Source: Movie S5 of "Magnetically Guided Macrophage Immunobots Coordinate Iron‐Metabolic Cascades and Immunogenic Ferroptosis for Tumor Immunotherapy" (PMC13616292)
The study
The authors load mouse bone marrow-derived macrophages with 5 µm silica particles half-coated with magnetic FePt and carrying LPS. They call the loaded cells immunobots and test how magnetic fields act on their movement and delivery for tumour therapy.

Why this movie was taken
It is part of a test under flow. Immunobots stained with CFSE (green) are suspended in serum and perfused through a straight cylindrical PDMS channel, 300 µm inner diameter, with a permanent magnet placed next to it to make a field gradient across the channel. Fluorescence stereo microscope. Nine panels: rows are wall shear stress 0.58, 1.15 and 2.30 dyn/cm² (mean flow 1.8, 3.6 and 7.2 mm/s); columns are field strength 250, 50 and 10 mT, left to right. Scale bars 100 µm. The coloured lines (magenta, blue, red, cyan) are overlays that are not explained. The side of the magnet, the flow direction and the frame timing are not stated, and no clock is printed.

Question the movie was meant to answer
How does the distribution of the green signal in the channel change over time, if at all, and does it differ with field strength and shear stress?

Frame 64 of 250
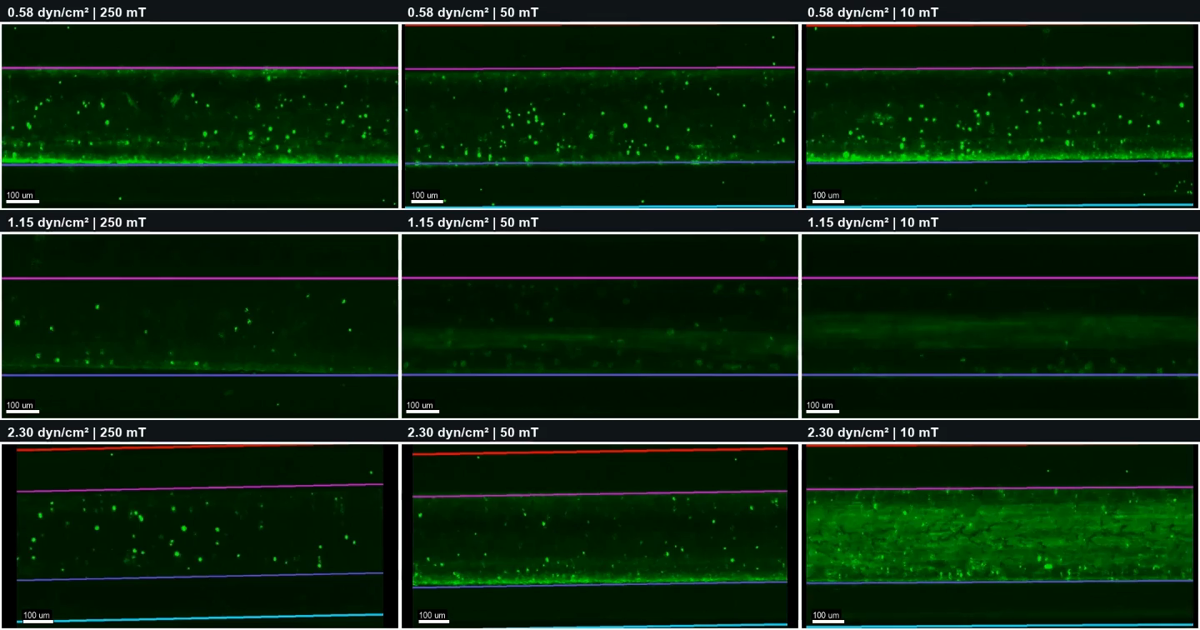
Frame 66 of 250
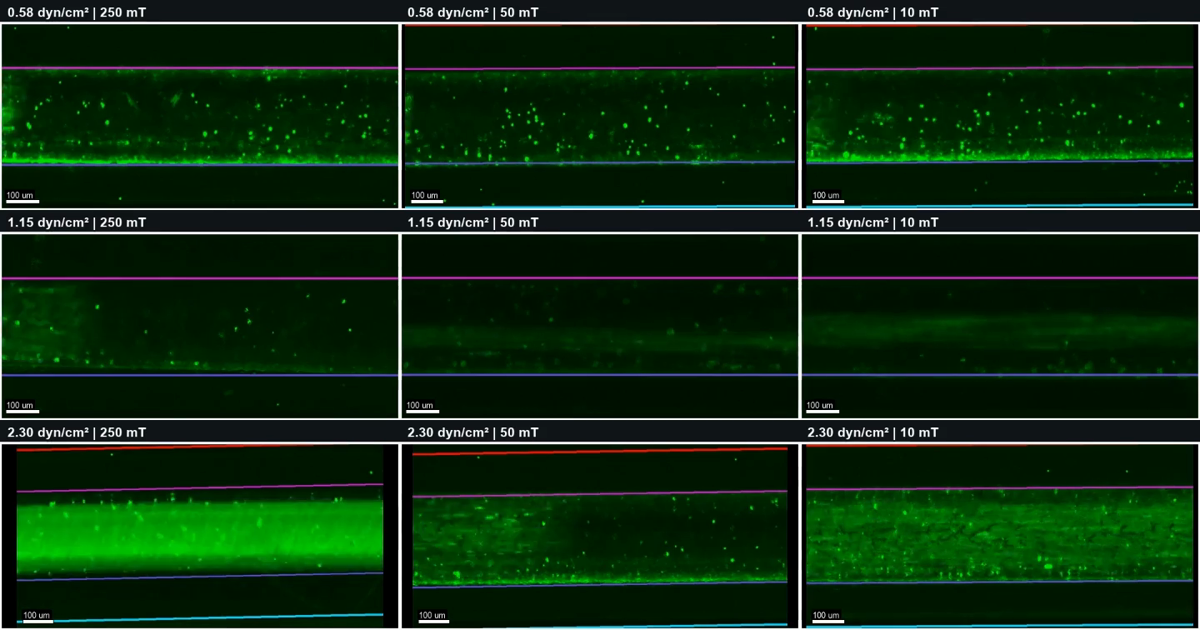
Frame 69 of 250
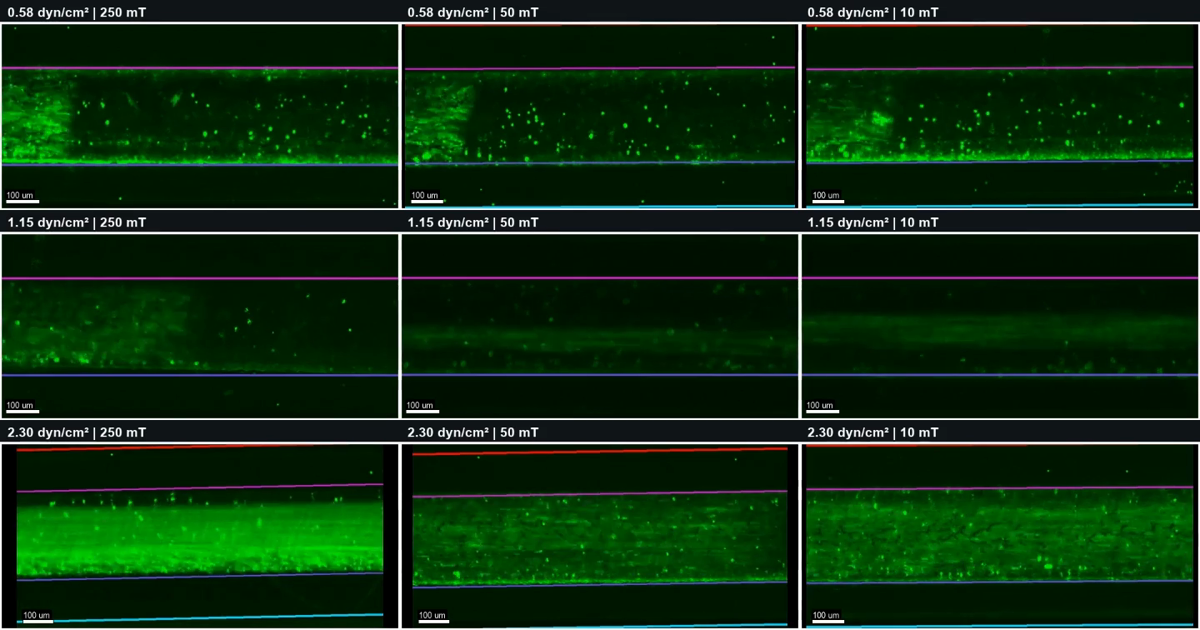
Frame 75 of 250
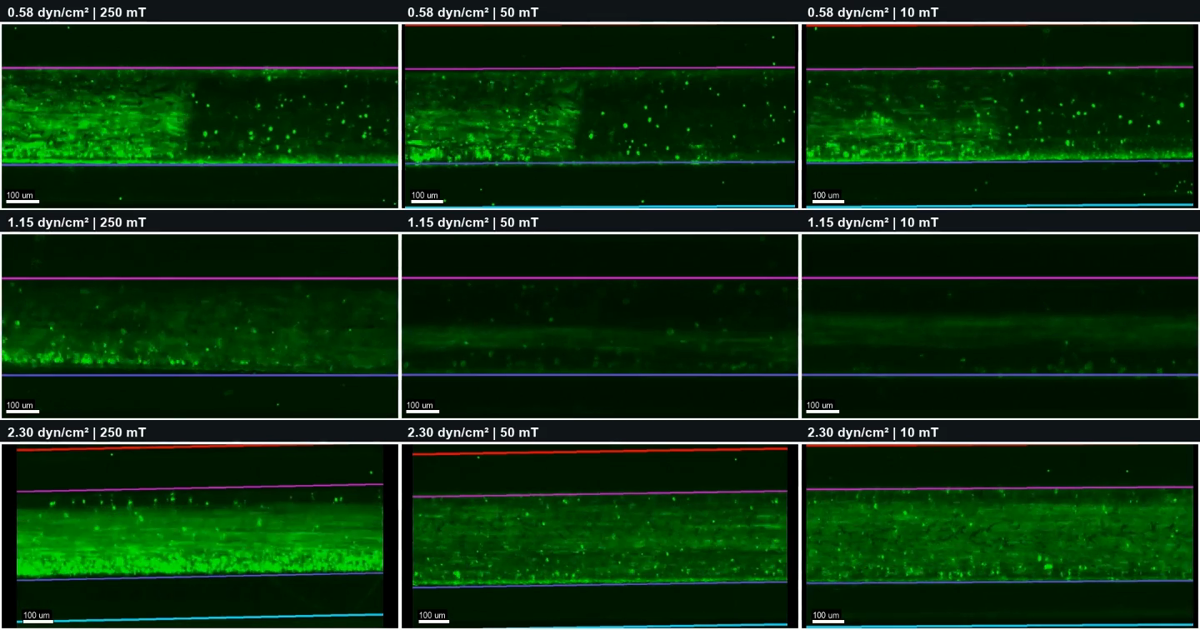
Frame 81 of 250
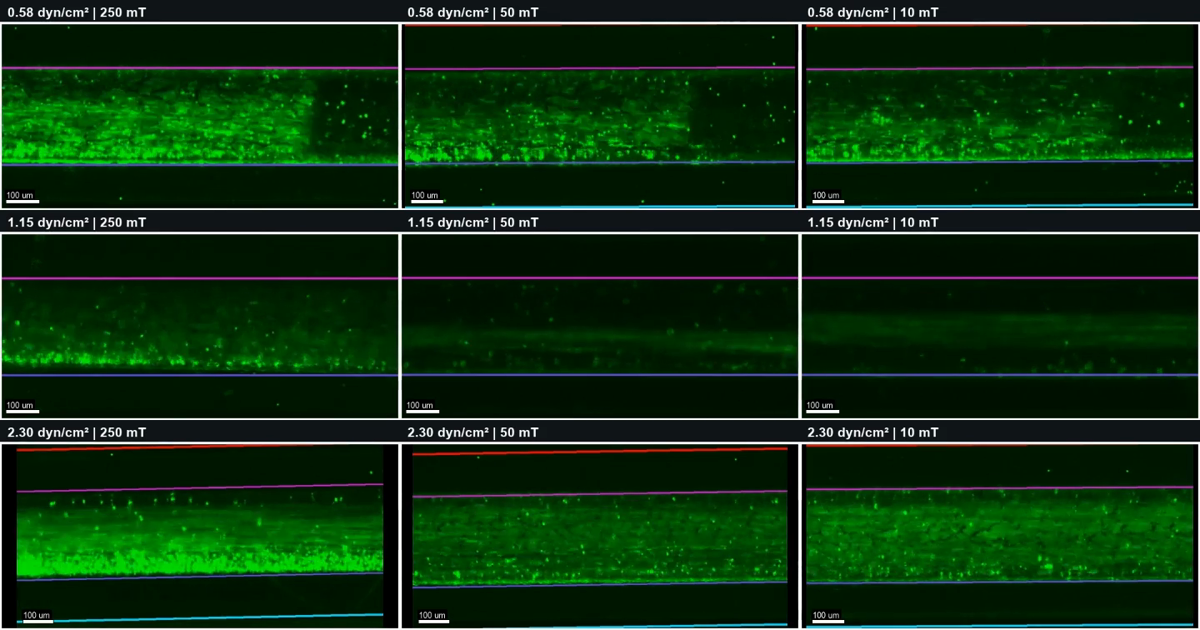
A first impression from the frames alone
The pre-existing wall line is lost or broken up when the front passes, so captured cells may not survive a moving interface. Seen: at frame 64 a thin bright line hugs the wall at 2.30 with 50 mT. Once the front has crossed (frame 69 onward) no continuous line is visible, and near-wall cells only build up again from about frame 93. At 0.58 with 10 mT a fairly solid line becomes separate clumps with gaps behind the front. Scattered resident cells elsewhere keep their places, so the loss looks selective for the line. Inference: either an air-liquid interface strips weakly held wall cells by capillary force, which far exceeds steady shear, or the line was partly light guided along a wall next to a different medium and vanished optically when serum filled the channel. The first reading concerns how firmly a weak field retains cells; the second means the starting line is not evidence of earlier capture. The notes mention the line but not its fate.

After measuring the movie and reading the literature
The wall line survives the arriving cell front
In the two panels named, the thin bright line along the channel wall is not stripped when the cell suspension arrives: it keeps its fine pattern and about nine tenths or more of its brightness, while a soft glow beside it dims.

Two things could not be tested. The main figure of this experiment was not available, and nothing in the movie or paper shows that the channel began full of air.

The first reader thought that a bright line on the channel wall was stripped, or vanished optically, when the cell front arrived. At full size it does neither. In the 2.30 dyn/cm², 50 mT panel the line can be followed bump by bump across the passage. None of 354 positions along it falls below 0.8 of its starting brightness, and its pattern matches the earlier pattern at 0.98, against at most 0.3 for shifted copies. In the 0.58 dyn/cm², 10 mT panel 1 of 354 positions is below 0.8 at frame 96, mean brightness falls 8%, and the pattern matches at 0.90-0.96. Erasing a fifth of the line by computer lowers the match to 0.56 and 0.37 soon after passage, so a comparable loss would have been seen. With the 250 mT, 0.58 panel, the line persists in 3 of 3 panels that allow the test. Each is one run.

Two results go the other way. Later in the 10 mT panel up to 16 of 354 positions fall below 0.8, none below half, long after the front. And a soft glow on the lumen side of the line really dims at the front, in 340 and 341 of 354 positions in the two named panels, though not on average in the 250 mT panel, where arriving cells brighten that zone. The glow keeps its pattern (0.91 and 0.87), and small spots inside or near it stay (11 of 13 and 11 of 11, the second a weak test), so swept-off cells are an unlikely cause. I infer that liquid replacing air reduces light bending; far-wall profiles showed no such dimming, so this remains untested.

In the 2.30/50 panel new cells collect about 10-20 pixels from the drawn wall, leaving a dimmer gap beside the line until the end, and the line hardly fluctuates. There it is best read as a fixed feature of the wall edge, old residue or trapped light; in the other panels piled cells hide the late line.

The paper mentions neither the line nor the front. Fig. S11 shows a bright starting edge in one panel, and the analysis subtracts the starting signal. Air bubbles are known to scrape attached bacteria from walls, but that is not seen here. The reported loss is a thumbnail illusion and says nothing about how firmly a weak field holds cells.

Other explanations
1) Capillary stripping of the line (first reader): 0 of 354 and 1 of 354 columns below 0.8 by frame 96, no gaps; 0.02. 2) Stripping only of a loose inner layer: the glow does fall in 340 and 341 of 354 columns, and 94 columns in 0.58/10 fall by more than 25 grey levels, but the pattern is kept and near-wall spots stay (11/13, 11/11); no cells were tracked leaving; 0.12. 3) The line was guided light that vanished on filling: it did not vanish; 0.02. A partly optical line that persists is not excluded. 4) New cells landing on the old line hide its loss: contradicted by r=0.98 in 2.30/50; 0.01. In late 0.58/10 and 0.58/250 overlying cells do prevent a test. 5) Video compression froze a static zone: in 0.58/50 the same depth fluctuates by 3.4-6.8 grey levels at D2-3 and 10.3 at D4; unlikely, 0.02. 6) Slow later loss in 0.58/10: up to 16 of 354 columns below 0.8; possible, small, and not tied to the front.

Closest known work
PMC5460265 (opened) is nearest to the proposed mechanism: a moving air bubble removes or rearranges attached bacteria where flow alone did not. Same proposed force; there removal is seen with patterned holes, here the line is not removed. PMC8233783 (opened) is nearest to the experiment: magnetic beads build up on the magnet-side wall of a microchannel, with the pre-deposition image used as a subtraction mask; it uses beads and a square channel, with no front passage reported in the passages read. PMC4805241 (search result only): theory of bead deposition. Nothing is left as new: the reported loss is absent.

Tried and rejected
Counting columns below 0.8 is insensitive late: in the erasing control it caught only 56% of erased columns at frame 96 in 2.30/50 because bright lumen fills in, so texture correlation is the main test. That test fails in 0.58/50, which has no clear line (0.42 intact, 0.39 erased), and late in 0.58/10 and 0.58/250 (r 0.12 and 0.05 at frame 249); not used as evidence there. Near-wall spot detection at D2-8 was uninformative (null 0.95). In 2.30/50 spots at D9-25 were kept 0.77 of 22 (null 0.32) and at D26-88 0.80-0.85. Spot shifts were too small and noisy to test lensing. Far-wall profiles show no dimming, so the optical effect was not found at a wall without a line. 2.30/250 has no starting line. 2.30/10 is already filled at its first frame and cannot test the passage.

